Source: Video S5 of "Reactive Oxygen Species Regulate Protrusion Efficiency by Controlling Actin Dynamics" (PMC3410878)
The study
The authors add hydrogen peroxide (H2O2) to PtK1 cells, a marsupial kidney epithelial line that spreads into a large, thin front, and examine cell edge movement, actin filaments and actin regulators.

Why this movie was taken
It is the H2O2-treated member of a pair; a separate movie shows a cell in control medium. The cell was injected with X-rhodamine-labelled actin, serum-starved for about 3 h, then incubated for about 30 min in medium with 500 µM H2O2 and oxyrase (to limit photobleaching). Single panel, greyscale: bright signal is labelled actin, which appears as fine speckles in the filament network; speckle movement can be followed to measure actin flow. Spinning disk confocal, 60X (x1.5) objective, one frame every 10 s for 10 min (61 frames). No clock or scale bar is visible in the first and last frames.

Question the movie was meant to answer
In a cell exposed to H2O2, how do the actin speckles move, in which direction and how fast, at the cell edge and further inside, and what does the edge itself do?

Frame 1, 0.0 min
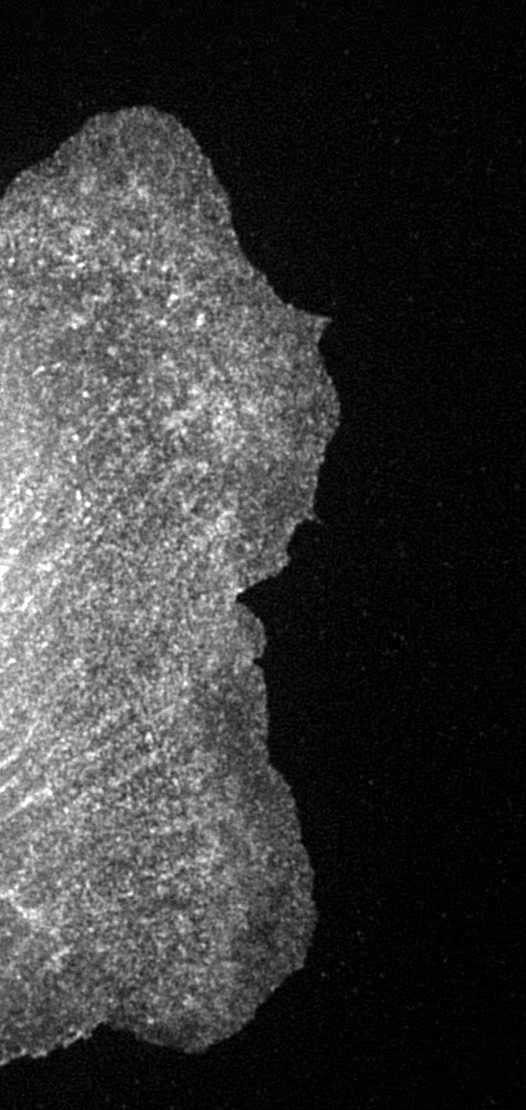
The free edge of a PtK1 epithelial cell normally advances on a thin actin sheet: filaments polymerise against the membrane in the lamellipodium, flow backward as they are disassembled by factors such as cofilin, and give way to a slower lamella where myosin II pulls on bundled filaments anchored by adhesions. Whether the edge advances depends on the balance between polymerisation outward and flow inward. Because only a fraction of the actin is labelled, filaments incorporate it unevenly, and the resulting speckles report how the network moves. The experiment asks how that flow and the edge respond to excess H2O2, which can oxidise signalling proteins and actin itself.

After about 30 min in H2O2, the cell is still widely spread, with a speckled network reaching the membrane and oblique bundles, probably contractile, deeper inside. The edge alternates between broad convex lobes and concave stretches, with a sharp notch midway and small pointed tips that may be adhesion-held remnants of local retraction. No continuous bright band lines the membrane, and actin beside the straight stretch below the notch is relatively sparse, so a dense lamellipodium is not evident here. One frame cannot show flow direction, speed, or whether H2O2 caused this shape.

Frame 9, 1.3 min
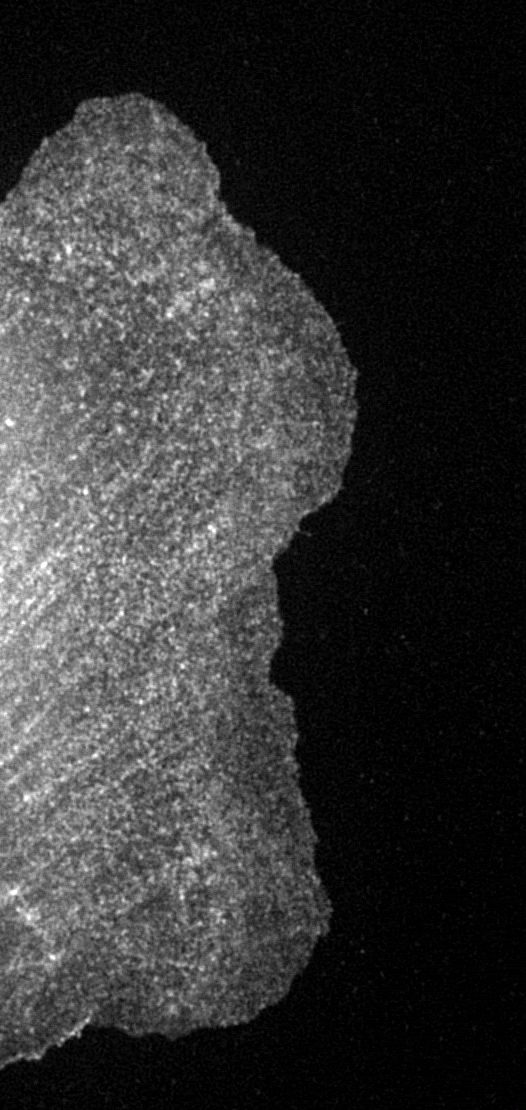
The cell is protruding along much of its free edge, so actin assembly there outpaces inward flow and retraction despite the H2O2. The upper lobe's concave flanks fill first: by about 0.5 min a small bulge has grown beside the pointed tip, and by 1.2 min the sheet has engulfed the tip to form one smooth convex front. The membrane midway also advances, reducing the sharp notch to a shallow recess. Not every sector moves outward: the lower margin pulls in slightly, and a small indentation forms between the top and side lobes.

Behind this advancing membrane the speckled network streams inward, away from the edge. It moves at roughly 0.8 to 0.9 µm/min in the outer few micrometres and at about a quarter of that 10 to 15 µm inside; these values assume diffraction-limited speckles, since there is no scale. Assembly must therefore supply both the membrane's advance and this backward flow. The decline is gradual, with no separate fast band resolved, although the outermost micrometre is too narrow to measure.

The newly filled rim carries finer, dimmer speckles than the network behind it, probably because it is thin and newly assembled. Protrusion therefore does not require a bright actin band here.

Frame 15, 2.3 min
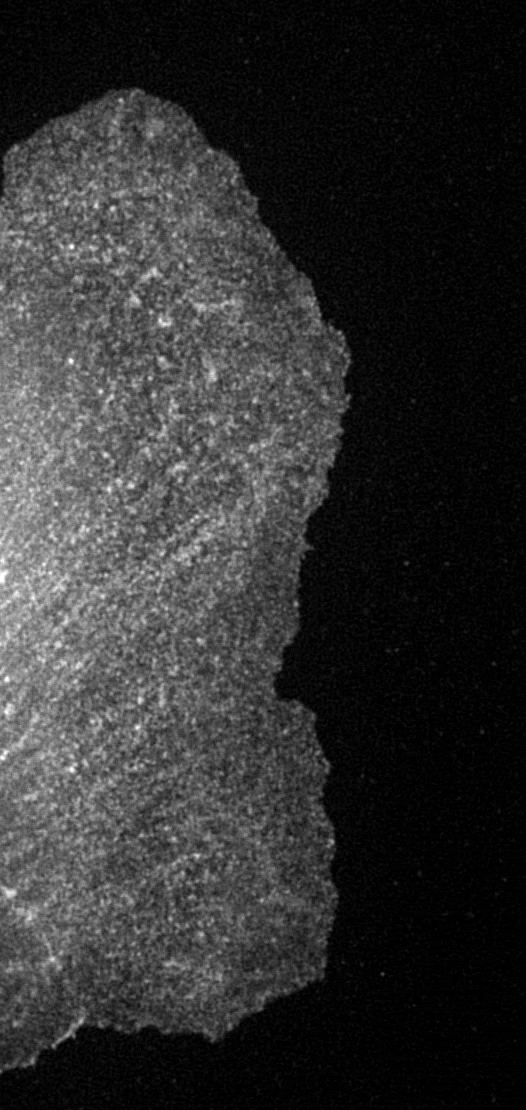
Protrusion is shifting along the cell edge, so the balance between actin assembly and inward flow is set locally. The concave sectors keep advancing: the shoulder between the top and side lobes is nearly filled by 2.2 min, the recess beneath the side lobe moves outward, and the lower lobe's side broadens. The top lobe's other flank also extends. The side lobe, by contrast, stalls, and from about 1.8 min its lower flank retracts and becomes ragged. The small notch above the lower lobe barely advances, probably because assembly there is weak or the network is held back.

Behind the filling shoulder, a bright actin cluster drifts inward while changing shape, and the fine speckles around it move the same way at roughly 0.7 µm/min. This is retrograde flow beneath an advancing membrane, with assembly outpacing it. Flow near the edge overall keeps the pace it had in the first minute, so a sector that stalls has more likely lost assembly than gained inward pull.

Oblique bundles now look more distinct toward the retracting flank; myosin pulling there is possible, but not shown.

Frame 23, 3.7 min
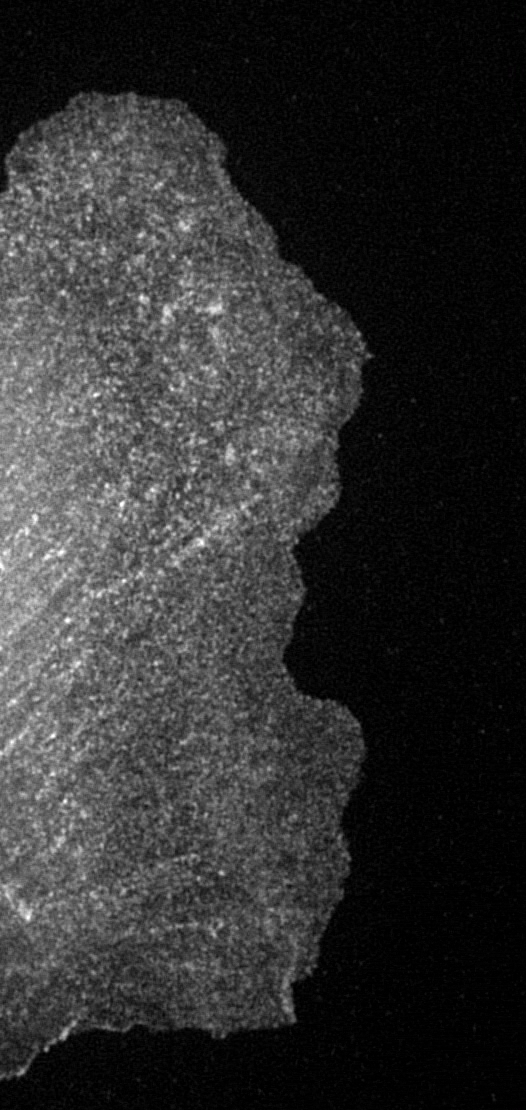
Individual sectors of the edge now switch between protrusion and retraction within about a minute, so the H2O2-treated cell keeps local control over actin assembly. The stalled side lobe restarts: by 2.8 min a dim, thin bulge pushes from its upper flank while the neighbouring membrane slips back slightly, and from 3.2 to 3.7 min that neighbour advances and smooths the step. The lower lobe's upper corner also extends strongly, whereas its opposite corner retracts to a pointed tip, perhaps held by an adhesion.

The recess below the side lobe deepens as small bulges grow on either side. The network behind it flows inward at roughly 1.1 µm/min, faster than before, and the membrane withdraws slightly more slowly than that. This fits a membrane carried in with the network once assembly there falters. An oblique actin bundle pointing toward the recess sharpens, as would fit myosin-driven compaction, although tension is not shown.

Behind the new bulge, two bright actin patches creep inward from about 3.2 to 3.7 min while the fine speckles around them flow inward at roughly 0.6 to 0.7 µm/min. Patches also appear and change shape, so local assembly adds to what the flow carries.

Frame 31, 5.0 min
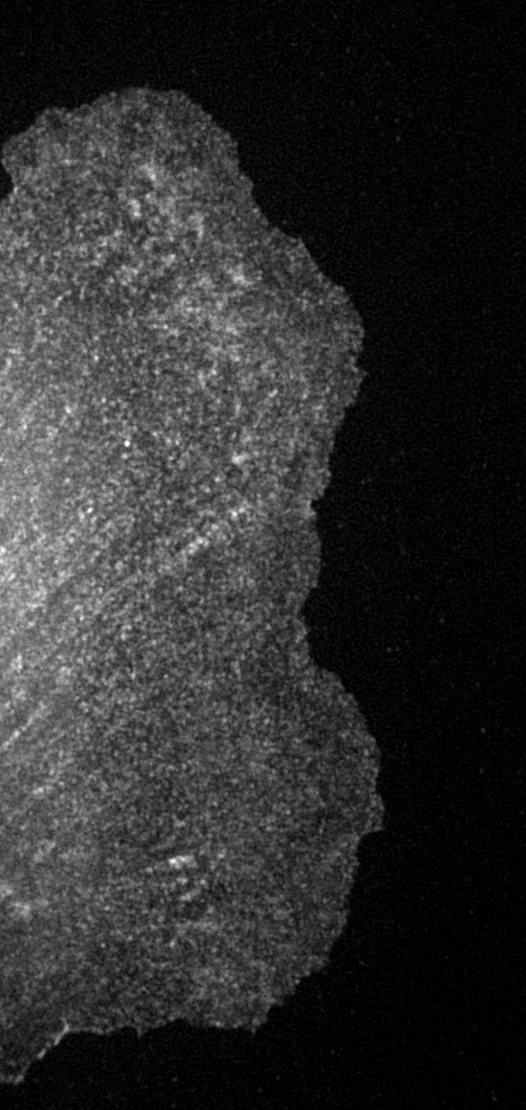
The cell extends the recess it had been losing, so retraction here was temporary and assembly against the membrane has again outpaced inward flow. From about 4.2 min the recessed membrane advances and the side lobe's lower flank slips back, smoothing the step between them. The lower lobe keeps bulging outward, and its flank fills in beside the pointed tip, which then recedes into a blunt corner by 5.0 min, as would fit release of a local attachment.

The network behind the recess still flows inward at roughly 0.9 µm/min, only a little slower than while the recess was deepening. Its return to protrusion therefore owes more to renewed assembly than to a halt in flow.

The oblique bundle keeps its place and its outer end stays near the recess, yet its speckles travel inward at roughly 0.5 µm/min, mainly along its length. The bundle is thus a standing pattern through which actin moves, presumably renewed at its outer end, and not a fixed, anchored cable. The recess advances with the bundle present, which weakens the idea that it was pulling the membrane in.

The patches in the side lobe briefly sharpen into a branched array at 3.8 min, then disperse, while a compact cluster forms in the lower lobe by 4.8 min, so local bundling and disassembly act on the flowing network.

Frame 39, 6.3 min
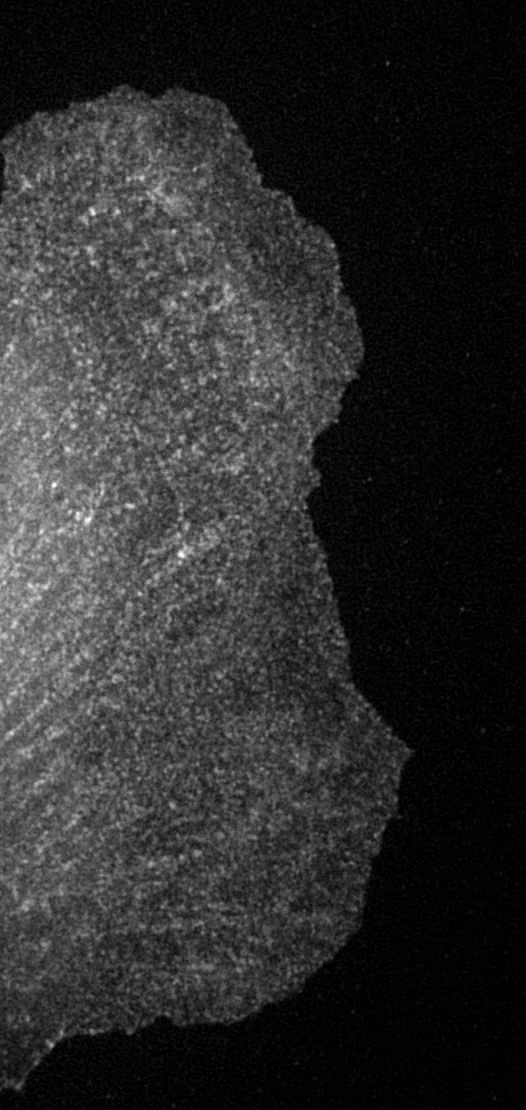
The cell keeps protruding while its inner network both flows backward and turns over, so edge advance and loss of bundled actin proceed side by side. Membrane below the side lobe moves out until, between 5.8 and 6.2 min, the last small notch disappears into a nearly straight edge. The adjoining lower lobe extends to a new pointed corner, while its far corner rounds off and the side lobe's lower flank slips back slightly.

Behind the advancing upper shoulder, a dim, finely speckled band widens parallel to the membrane, and coarser actin stays behind it. The band is probably thin, newly assembled network. Speckles within it move inward at roughly 0.8 µm/min, so the membrane leaves new network behind as it advances; disassembly along the inner margin could also widen the band.

Inward flow quickens in the interior of the lower half of the cell, reaching roughly 1.0 µm/min around the lower lobe's compact cluster and 0.8 µm/min along the oblique bundle. The cluster fades while drifting inward with this flow, as fits unbundling or disassembly during transport. The oblique bundle shortens to a middle segment. Faster flow while the membrane advances means that assembly has risen too, although its cause, such as stronger myosin pulling or looser coupling to adhesions, is not shown.

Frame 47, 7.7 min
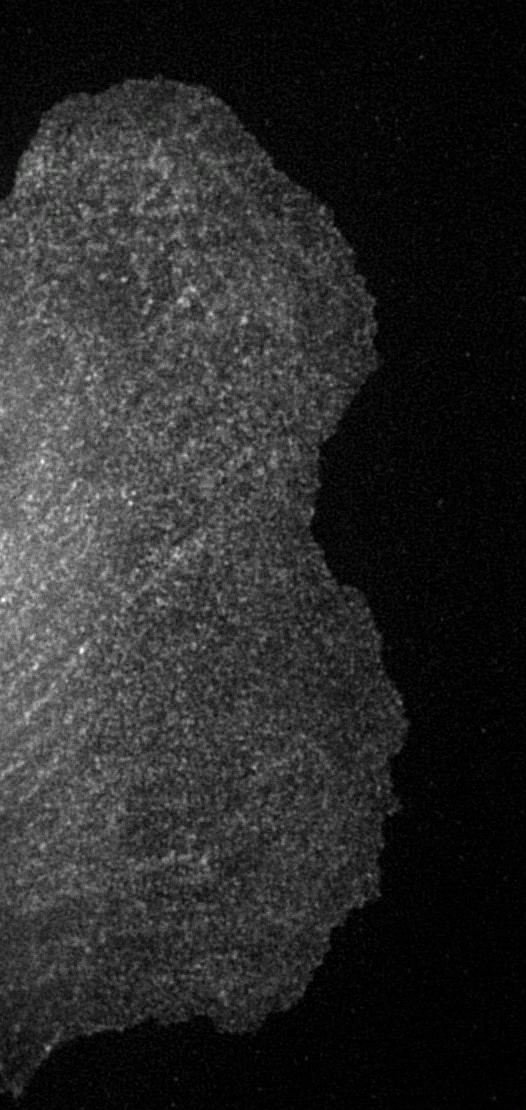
The cell reshapes its front by protruding in some sectors while giving up others, so edge control stays local after more than half an hour in H2O2. By about 6.8 min the upper shoulder joins the top and side lobes into one smooth front, which keeps advancing. The opposite flank of the top lobe retracts gradually throughout. The recess below the side lobe stays put, but the membrane next to it advances steadily, absorbing the lower lobe's receding pointed corner into a blunter front by 7.7 min. The lower lobe's far flank slips back and turns ragged.

The stationary recess is not inactive: the network behind it still flows inward at roughly 0.8 µm/min, so assembly there must just match the flow. Flow in the lower lobe's interior falls back from its earlier peak to about 0.7 µm/min.

The dim band behind the shoulder fills with coarser speckles, probably as new network matures. One actin cluster in the side lobe moves inward while drawing out into an oblique streak, whereas its neighbour disperses. The fine speckles around them flow inward more slowly, at about 0.4 µm/min, so reorganisation as well as transport shapes the streak.

The shortened oblique bundle lengthens again until about 7.2 min, then fades, so its assembly appears reversible, though general dimming may contribute.

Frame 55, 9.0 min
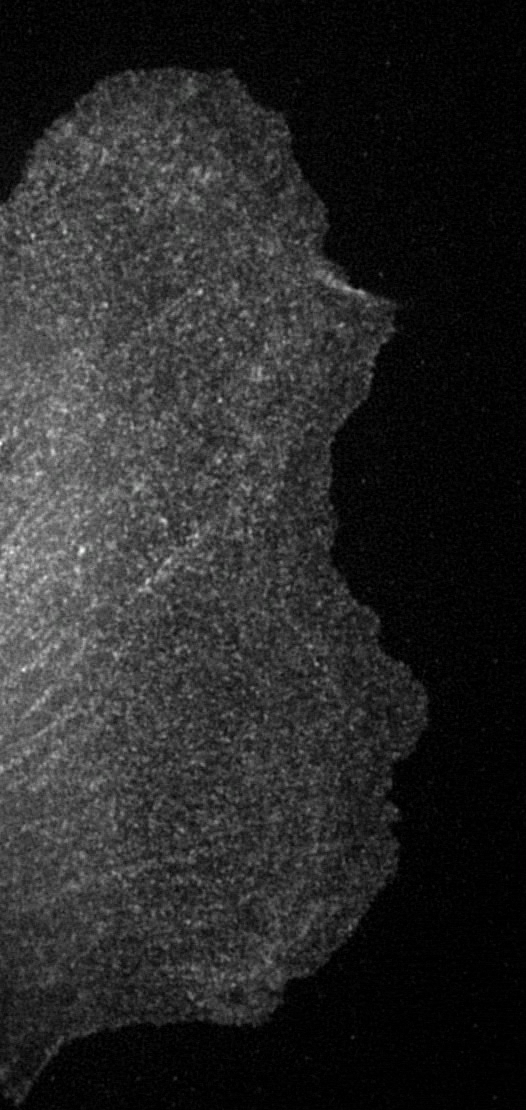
The upper shoulder's steady advance gives way to a sharp local retraction, so protrusion in one sector can fail within tens of seconds. From about 8.2 min the membrane between the shoulder and the side lobe's tip pulls in, while the tip stays out and extends and the top lobe's near flank advances, leaving a deep notch. Inward flow just behind the collapsing shoulder rises by about a third, to roughly 1.4 µm/min, and the membrane falls back at a broadly similar rate. Assembly there has thus probably stalled while the network is also drawn in faster. Actin brightens along the retracting margin by 8.3 min and stays bright. This could be network compacted by contraction or held between anchored points, or a lifted fold or ruffle, since a thicker edge would also look brighter.

The recess below waits until after 8.5 min, then moves out, and the lower lobe forms a rounded bulge. Its far flank slips back slightly at first, then advances by 9.0 min.

Further behind the notch, an oblique actin streak persists almost in place, where flow has slowed to about 0.2 µm/min, so the faster pull stays near the edge. The main oblique bundle brightens again at 7.8 min and remains as a shorter segment, with speckles still moving inward through it at roughly 0.5 µm/min.

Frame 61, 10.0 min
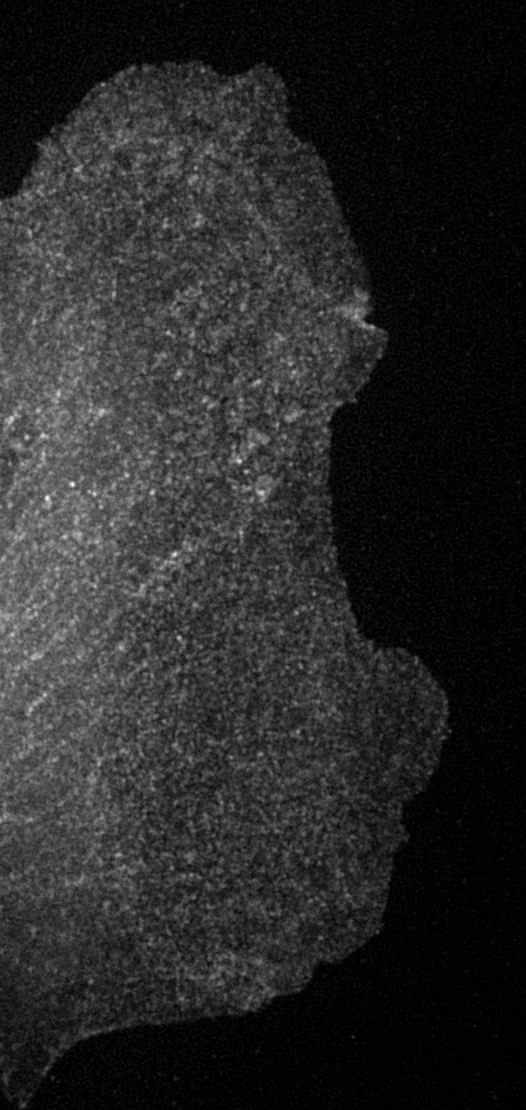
The cell reverses the shoulder's retraction within a minute, so the collapse was local and left the capacity for assembly there intact. Membrane between the top and side lobes refills the notch by about 9.5 min, then pushes into a convex front with a dim, probably thin and newly built rim, while the side lobe's tip slips back. Inward flow behind the refilling shoulder drops from its peak to roughly 0.8 µm/min, so slower flow as well as renewed assembly favours the advance. Behind the receding tip flow stays high, at roughly 1.2 to 1.3 µm/min.

The bright actin on the notch's margin loses its inner end first as new sheet grows past it, then condenses into a patch beside the tip. This fits compacted actin or a fold being dispersed or flattened, but does not decide between them.

The recess moves out slightly until about 9.3 min, then pulls in, most clearly near the lower lobe, and smooths into a concave arc, as tension between anchored ends could produce. The lower lobe bulges further, and the step on its far flank fills in.

Behind the recess, actin clusters brighten by 9.5 min beside the persisting oblique bundle. They form within network that still moves inward at about 0.5 µm/min, so the brightening is local bundling or assembly and does not mark a halted zone.

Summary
A PtK1 cell advances where actin assembly against the membrane outpaces inward flow and retraction. In H2O2 this cell kept the whole outer network flowing inward for ten minutes while setting protrusion sector by sector. It filled the concave flanks and midway notch by 2.3 min, then its side lobe stalled, partly retracted and restarted by about 2.8 min. The recess below deepened by 3.7 min and refilled by 5.0 min; the last notch beneath it vanished around 6.2 min, though the sector was a recess again by 7.7 min. The upper shoulder became one smooth front by about 6.8 min, collapsed sharply from 8.2 min as flow behind it quickened, and refilled by 9.5 min as flow slowed. Over ten minutes the top and lower lobes gained ground, while the lower margin pulled into a smooth concave arc ending in a point. Inside, actin clusters formed and dispersed, and an oblique bundle weakened and sharpened repeatedly without vanishing.

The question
Actin speckles move inward, away from the edge, throughout. Flow is fastest near the edge, roughly 0.8 to 0.9 µm/min in the outer few micrometres, falls to about half by 7 to 10 µm and a quarter by 10 to 15 µm, and has no consistent inward direction deeper. The ratios are firm; absolute speeds assume diffraction-limited speckles, since there is no scale, and the outermost micrometre was not measured. The edge cycles locally between protrusion and retraction with net advance (compare 0.0, 5.0 and 10.0 min). The paired control cell has the same inward pattern, but flow about 15 to 30% slower near the edge, roughly half as fast at 7 to 15 µm, and about a third of the net edge advance. Faster flow and protrusion in H2O2 therefore fit this pair, but one cell each cannot separate treatment from cell-to-cell variation. In the study's blebbistatin movies, with or without H2O2, flow beyond the outermost few micrometres nearly stops, so myosin II probably drives most of it here.

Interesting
1. The cell advances behind a dim, finely speckled rim without a continuous bright band (1.2, 6.2 and 9.5 min). The control cell's rim is also dim, so this need not be an H2O2 effect; thinness or sparse branching could explain it. Staining for Arp2/3, cofilin and phalloidin with a volume marker would test it.

2. At the shoulder, flow rises by about a third during the collapse and falls during refilling, while actin brightens along the retracting margin by 8.3 min and later condenses beside the tip. I am confident of the sequence; a burst of contraction with stalled assembly is a guess, and the bright line could be compacted network or a lifted fold. A membrane marker with z-stacks and a myosin II marker would separate these.

3. The oblique bundle stays in place while its speckles move inward through it at roughly 0.5 to 0.8 µm/min, so it is a standing structure that is continually renewed, not a fixed cable. What holds its position is uncertain; an adhesion at its outer end could nucleate it. Imaging paxillin and myosin II, then photobleaching a mark on the bundle, would test it.

